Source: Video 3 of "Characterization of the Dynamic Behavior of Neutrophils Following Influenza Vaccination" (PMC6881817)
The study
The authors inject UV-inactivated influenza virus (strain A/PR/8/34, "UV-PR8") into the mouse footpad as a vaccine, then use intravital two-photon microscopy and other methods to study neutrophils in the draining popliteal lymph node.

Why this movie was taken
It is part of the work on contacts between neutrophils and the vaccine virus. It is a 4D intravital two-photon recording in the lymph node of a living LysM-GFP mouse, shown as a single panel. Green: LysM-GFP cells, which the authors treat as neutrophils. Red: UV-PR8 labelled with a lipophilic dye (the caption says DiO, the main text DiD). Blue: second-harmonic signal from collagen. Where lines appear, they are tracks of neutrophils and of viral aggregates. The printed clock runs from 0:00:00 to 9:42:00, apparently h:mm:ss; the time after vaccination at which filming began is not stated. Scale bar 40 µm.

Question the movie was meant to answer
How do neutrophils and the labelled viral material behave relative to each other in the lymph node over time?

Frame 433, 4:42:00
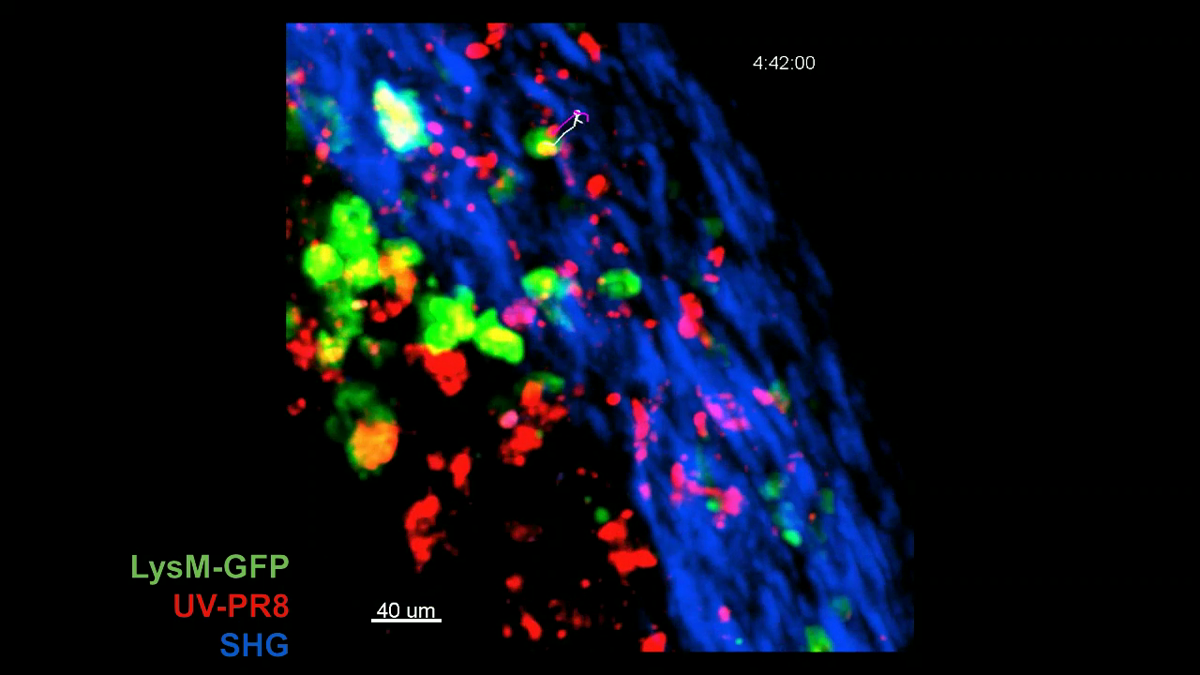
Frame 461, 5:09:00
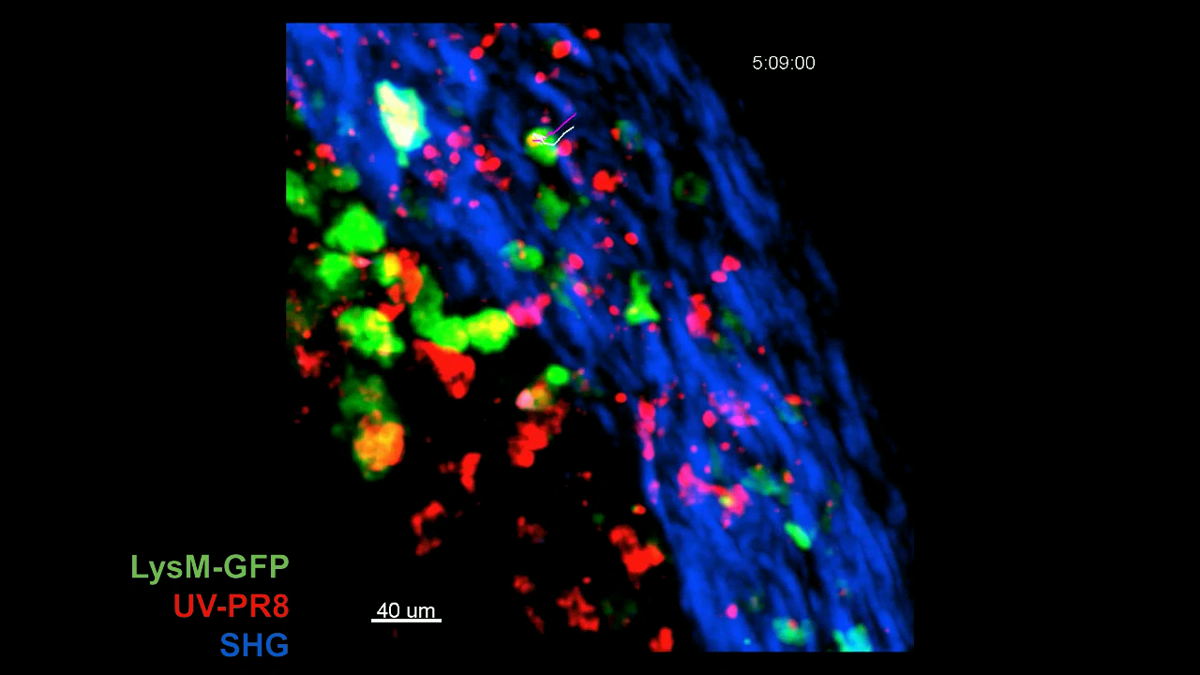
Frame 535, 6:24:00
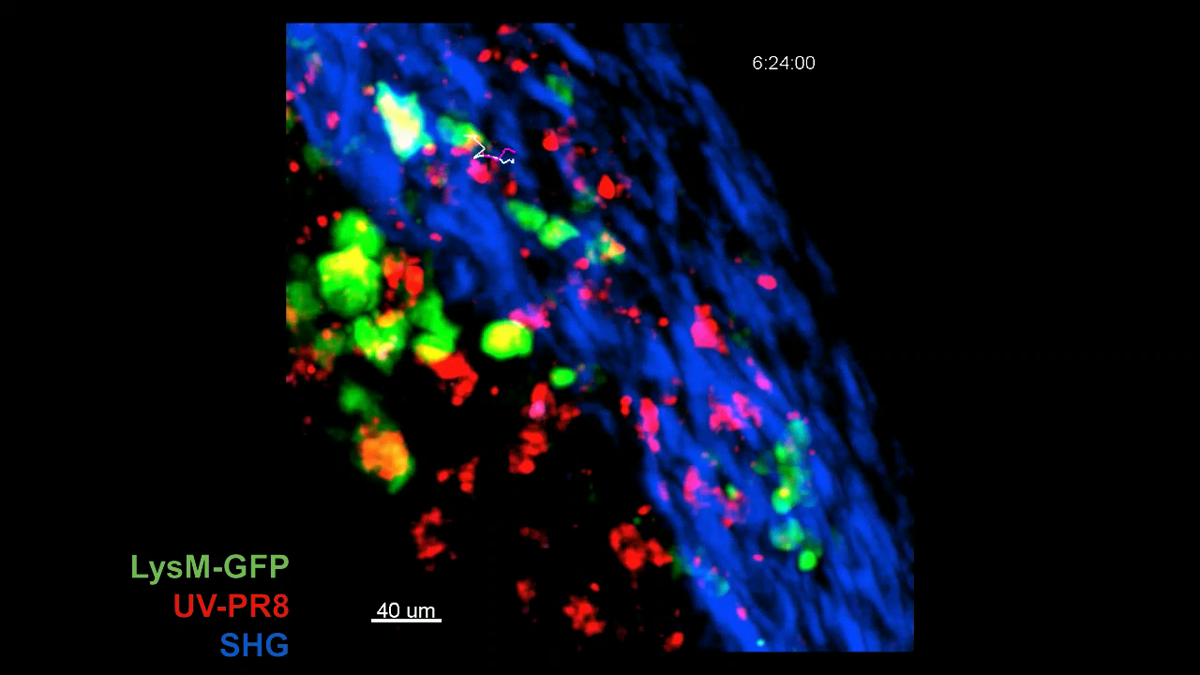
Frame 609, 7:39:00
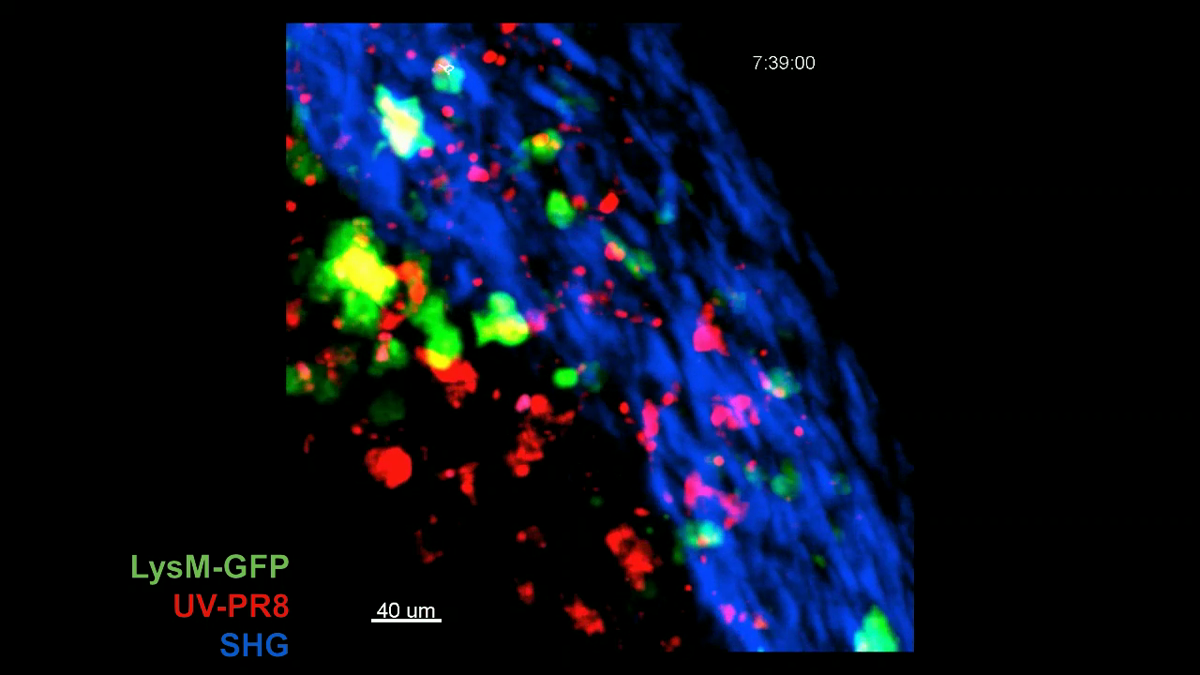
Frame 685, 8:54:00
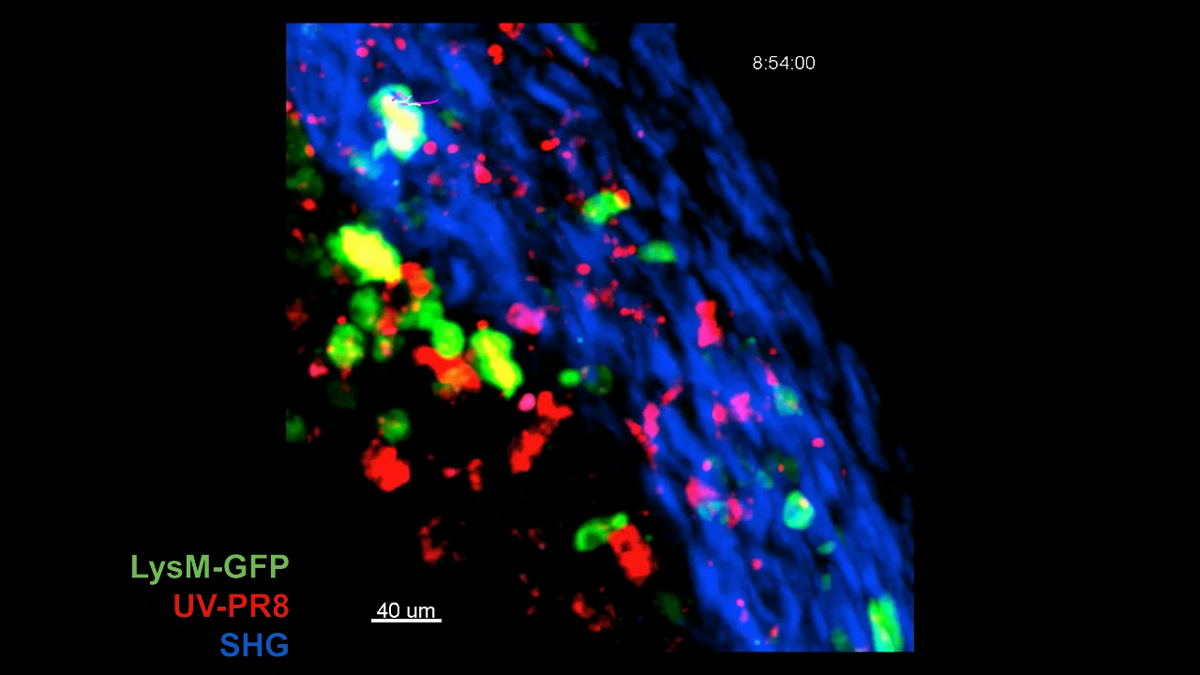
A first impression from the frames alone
Abrupt loss of all GFP from a virus-loaded body while its virus stays. Frames: the body is orange with a GFP rim and a dim GFP extension at 6:24-6:39. By 6:57 only a smoother, rounder viral mass remains at the same place (notes time the loss to 6:36-6:45). Cap, rim and overlap vanish together, no GFP cell is seen leaving, and neighbouring GFP cells stay bright. Established: cytosolic GFP escapes quickly when a plasma membrane ruptures, while lipophilic dye in membranes or aggregates can remain. Inference: this could be lytic death of a virus-loaded phagocyte. A GFP cell slipping out of depth is the main rival.

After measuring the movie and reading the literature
A virus-filled cell probably bursts, leaving its virus
In one vaccinated mouse's lymph node, one large, nearly stationary, virus-packed green cell lost all its visible green protein within about six minutes while its red-labelled virus stayed put, which most likely means that its outer membrane broke open, although no test of cell death was made.

Three tests that would settle this finding cannot be run: neighbouring z-slices, a death dye and a macrophage marker. What follows rests on one body in one movie.

Macrophages in the sinuses of lymph nodes trap virus arriving in lymph. In this vaccine model the authors state that they then die in a necrosis-like way and release IL-1α. The event here fits such a death, caught in a movie made to show a neutrophil carrying virus.

What is seen: a large, nearly stationary GFP body, filled with a red virus mass about 27 µm wide in projection, stayed GFP-positive for 6.6 h. Its GFP then fell from 210 to 73 to 2 units at 6:39, 6:42 and 6:45, dimming in place. Afterwards the green-to-red ratio in the mass equalled that of GFP-free virus. The virus kept its brightness and place but lost about a fifth of its area. A small GFP blob bridged to the body faded later, within another 6 min, so not everything vanished together.

Artefacts: neighbouring GFP stayed bright. A small depth or tilt change occurred just before the loss, but 29 of 29 depth-matched earlier frames kept their GFP. The serious rival is a GFP cell sliding off a virus mass. One such departure is visible at 3:15-3:33, ending at this very body, and GFP patches wandered over the body earlier. That departing cell could be followed; here nothing is seen to leave. A 4-h scan flagged two sites: this body and a moving cell.

What is inferred: membrane rupture, about 70%; macrophage identity, about 55%. Whether virus or long laser exposure killed the cell is unknown.

Afterwards, the nearest GFP was about 39 µm from the mass; a cell came within 10 µm after some 40 min, under 5 µm after 100 min, and overlapped the mass from 9:24. I withdraw the idea that neutrophils stayed away: there was slow approach, without a dense swarm. With one event and no baseline, nothing can be said about cause.

The kind of event is known. Cargo-loaded sinus macrophages have been seen taking up an impermeant dye in living nodes (PMC6262026), and the source describes the process without reporting this event in the text and figures examined. The group's 2017 study could not be opened and may show it live. Only the minute-scale timing in one virus-loaded cell is left as new.

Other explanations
1. A GFP cell, or several, hugging a GFP-free virus mass left through depth: about 20%. For: one GFP cell left another virus mass and reached this body at frames 347-365, and GFP patches wandered over it. Against: that departure was trackable as a moving shape, whereas here GFP dims in place after 6.6 h and nothing emerges. The decisive test (neighbouring z-slices) cannot be run.
2. Whole-body depth or focus change: about 3%. For: small depth or tilt change at 541-549. Against: red brightness unchanged; 29 of 29 depth-matched earlier frames kept GFP.
3. GFP quenching or loss without rupture: about 5%; cannot be excluded.
4. Display, blend or splice artefact: about 2%.
Cause is separate: virus load, or laser damage over many hours of imaging, could each have killed the cell; not testable here. Plain bleaching is excluded because neighbours stay bright. Cell identity (macrophage, monocyte, dendritic cell, neutrophil cluster) is open.

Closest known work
Nearest opened: PMC6262026. Same: intravital imaging of cargo-loaded subcapsular sinus macrophages dying in the lymph node, with an impermeant dye (Sytox Orange) at about 2 h, loss from 4 h and almost complete by 12 h. Different: ISCOMATRIX adjuvant instead of influenza virus; debris went to monocytes; no minute-scale timing in the passages read.
PMC6881817 (opened, source): same model; states necrosis-like macrophage death and neutrophil uptake of necrotic material; no single-cell timing.
Chatziandreou et al. 2017, Cell Reports: NOT opened (no PMC record found); known only through citations. It may show such deaths live and is the main limit on novelty. Sagoo et al. 2016 (vaccinia, pyroptotic burst): NOT opened, cited in PMC6262026.
PMC11364670 (opened): nothing closer in the passages read. PMC3365896, PMC6413714, PMC6962235: abstracts only.
Left as new: only the timing in one cell, GFP loss in at most 6 min after at least 6.6 h of virus carriage, with the virus mass left in place.

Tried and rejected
Depth or tilt change: present at 541-549 but too small to explain the loss. Escaping GFP cell: no lasting gain in GFP area elsewhere, but nearby gains and losses from moving cells are too noisy to decide. GFP halo: none. Second example in this movie: short-window scans are swamped by moving cells, so other deaths in less sessile cells could be missed; 347-365 is a departing cell and 685-691 a moving cell. 'Smoother, rounder' mass: not supported by solidity. 'Surrounding GFP falls after the death': rejected by the wider trace. 'Virus mass ignored': rejected, a GFP cell was within 10 µm after about 40 min. Movie 7 replication: not resolvable. One script stopped on an error (rerun as 11) and one output was truncated (rerun as 21).

